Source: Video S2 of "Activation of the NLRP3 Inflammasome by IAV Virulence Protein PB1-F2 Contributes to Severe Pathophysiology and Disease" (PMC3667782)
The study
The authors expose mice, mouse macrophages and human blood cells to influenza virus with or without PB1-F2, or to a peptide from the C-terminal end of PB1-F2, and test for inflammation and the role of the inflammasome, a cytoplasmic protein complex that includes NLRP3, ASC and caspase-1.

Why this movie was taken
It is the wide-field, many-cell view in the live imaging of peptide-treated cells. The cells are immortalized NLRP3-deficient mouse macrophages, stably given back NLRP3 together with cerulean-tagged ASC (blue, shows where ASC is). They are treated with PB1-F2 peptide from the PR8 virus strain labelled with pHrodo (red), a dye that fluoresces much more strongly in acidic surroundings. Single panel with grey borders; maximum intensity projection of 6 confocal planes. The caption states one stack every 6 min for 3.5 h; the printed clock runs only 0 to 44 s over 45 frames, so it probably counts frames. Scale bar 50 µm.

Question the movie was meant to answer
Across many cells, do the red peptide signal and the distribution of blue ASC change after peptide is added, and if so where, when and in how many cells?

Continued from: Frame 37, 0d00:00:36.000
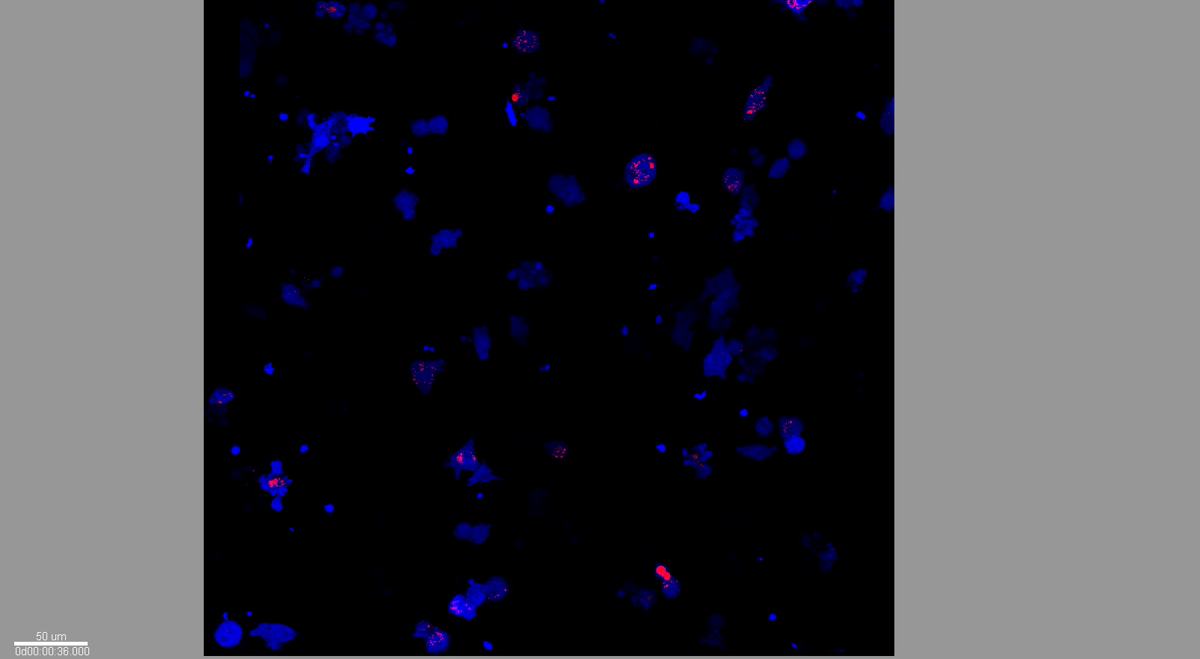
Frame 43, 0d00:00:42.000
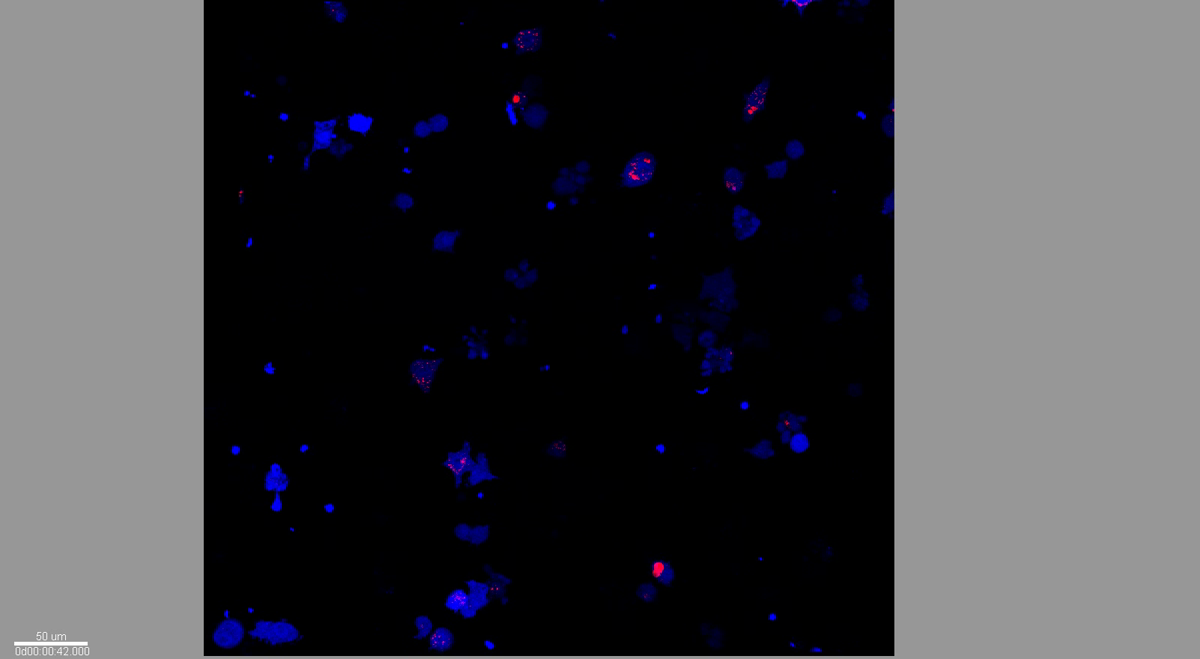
Some dying macrophages now lose peptide acidity before their remaining ASC. The lobed cell at lower left keeps its ASC-filled lobes, but its central pHrodo cluster shrinks steadily and is gone after about four stacks. Bleaching alone is unlikely, since loaded neighbours stay bright. Vesicle leakage or failed proton pumping as ATP runs out would fit, though vesicles could have moved out of the planes. The loaded, lobed cell below right of centre loses its last puncta early in the interval, while its ASC fades over the following four stacks. This order is the reverse of the loaded cells that collapsed early around compact bodies, where ASC drained first, so the two routes probably differ in mechanism.

Death also reaches cells with little visible peptide. The bright cell right of centre, with few puncta, begins to lobe, and two neighbours left of centre then break into dim lobes together within one stack. A round cell at left vanishes in one stack without a body. At upper left, the dim lobed remains between two bright cells dissolve, leaving both bright cells intact.

Lobing is not always quickly terminal: a beaded cell at upper right rounds up and persists. The most loaded macrophage above centre also survives with diffuse ASC. No cell visibly drains to a compact body in this interval.

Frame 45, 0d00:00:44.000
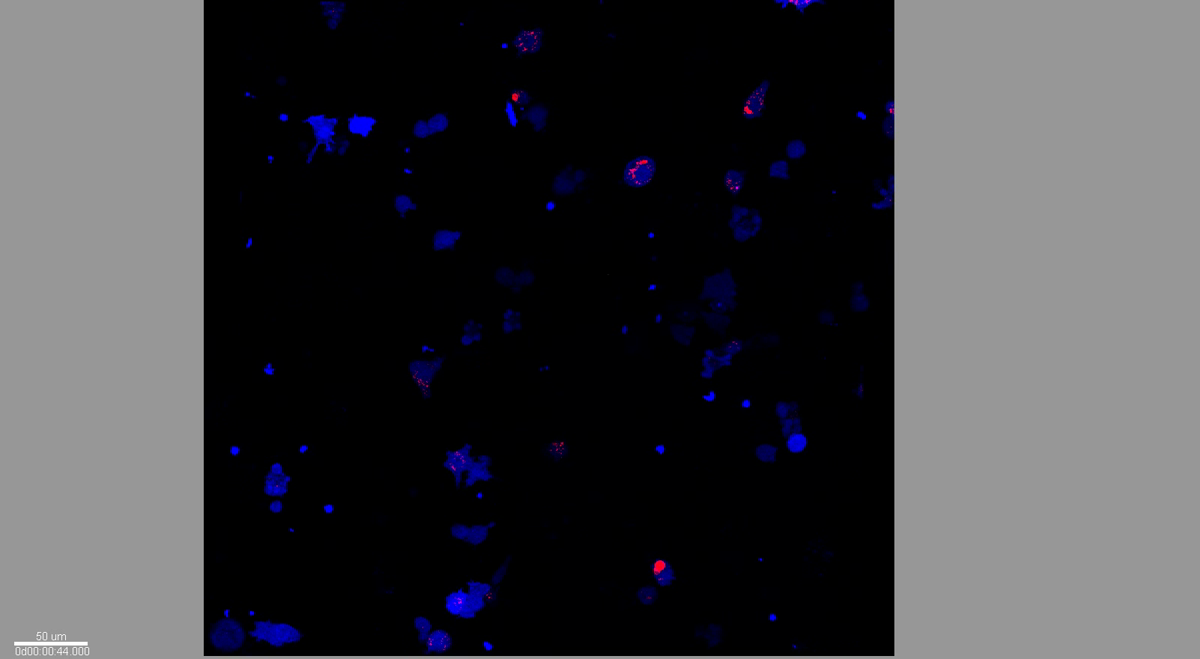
Cell loss continues without a speck in its last visible case, while a few macrophages hold on. The large, smooth, ASC-filled round cell in the lower left corner had kept its brightness for many stacks; within one stack it loses about a third of it, then dims a little more while its outline stays put and no bright body forms. That looks like leakage of soluble ASC through a failing membrane rather than condensation. The dim lobed cells left of centre rearrange their lobes without dispersing, so their fate is open. At upper left, two bright cells survive beside dissolving lobed neighbours and keep reshaping their edges; the left one keeps its long process.

Surviving cells still move acidic peptide. In the most loaded macrophage, puncta line up in a curved band within diffuse ASC; in the triangular cell left of centre they shift toward one end. A cell below and right of centre loses visible puncta while keeping dim ASC, by de-acidification or movement out of the planes.

The movie ends with uneven peptide acidification, about a fifth of the starting ASC-filled area, and many fixed compact ASC bodies where cells collapsed. No cell drains into a new one here, and without untreated cells the losses cannot be assigned to peptide.

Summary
Macrophages take up PB1-F2 peptide into vesicles that acidify, making pHrodo bright. Cytosolic NLRP3 can, when triggered, gather ASC into a speck that activates caspase-1. At clock 0, ASC fills most cell bodies and acidic peptide is almost absent. Puncta appear at clock 1 and reach about a quarter of cells at clock 3 and nearly half at clock 5; total signal peaks around clock 9 to 13, then falls. From clock 3, individual macrophages drop, usually within one or two stacks, from diffuse ASC to a faint ghost beside a compact ASC body 3 to 7 µm wide. About twenty cells do so, mostly between clock 3 and 22, the last near clock 29. From about clock 10, a second route grows: cells bleb or lobe with ASC in every fragment, then often vanish. By 44, ASC-filled area is about a fifth of its start; many compact bodies remain. If each clock unit is 6 min, clock 5 is about 30 min, but 44 intervals would exceed the stated 3.5 h, so these times are approximate.

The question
Yes for both signals, with limits on cause. Acidic peptide rises from none to about half of the cells and then declines. ASC changes in two ways: roughly twenty of about 140 starting cells drain to compact bodies consistent with specks, and far more lose ASC by lobing or lysis. The paper's close-up, which covers part of this same field, shows several of these bodies more sharply at 3 to 5.5 µm, and its caption calls the response ASC speck formation. Abundant tagged ASC and saturation may explain their size; some may still be sealed fragments, and a few were present at the start. Some collapsing cells were heavily loaded, others had few or no visible puncta. In the latrunculin-treated companion movie, which is shorter, there is no visible pHrodo signal and no comparable collapse in the frames examined, which supports a need for actin-dependent uptake. It is not an untreated control, so this movie alone does not prove peptide causation.

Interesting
First, many compact ASC bodies stay almost fixed for tens of stacks, outlasting the cells that left them. Released specks fit best, since other work shows specks escaping pyroptotic cells [PMC9174887]. A membrane-integrity dye, plus NLRP3-deficient and caspase-1-inhibited cells, would test this.

Second, the order of losses differs by route. Two heavily loaded cells at clock 10 to 14 drained ASC to a body before or as their puncta vanished, whereas two lobed cells lost puncta before ASC between 36 and 42. Speck-led lysis and a mitochondrial or energy-failure death could explain this; PR8 peptide can trigger BAK/BAX-dependent death in other work [PMC2908617]. I am confident of the order, not the cause. A pH-insensitive second dye and a galectin-3 damage reporter would test it.

Third, load did not predict fate: the most loaded macrophage above centre kept diffuse ASC to 44 while its puncta gathered into a curved band, whereas cells with little visible peptide collapsed. Survival may reflect intact vesicles or low NLRP3. Tracking single-cell load, NLRP3 level and fate would test this.

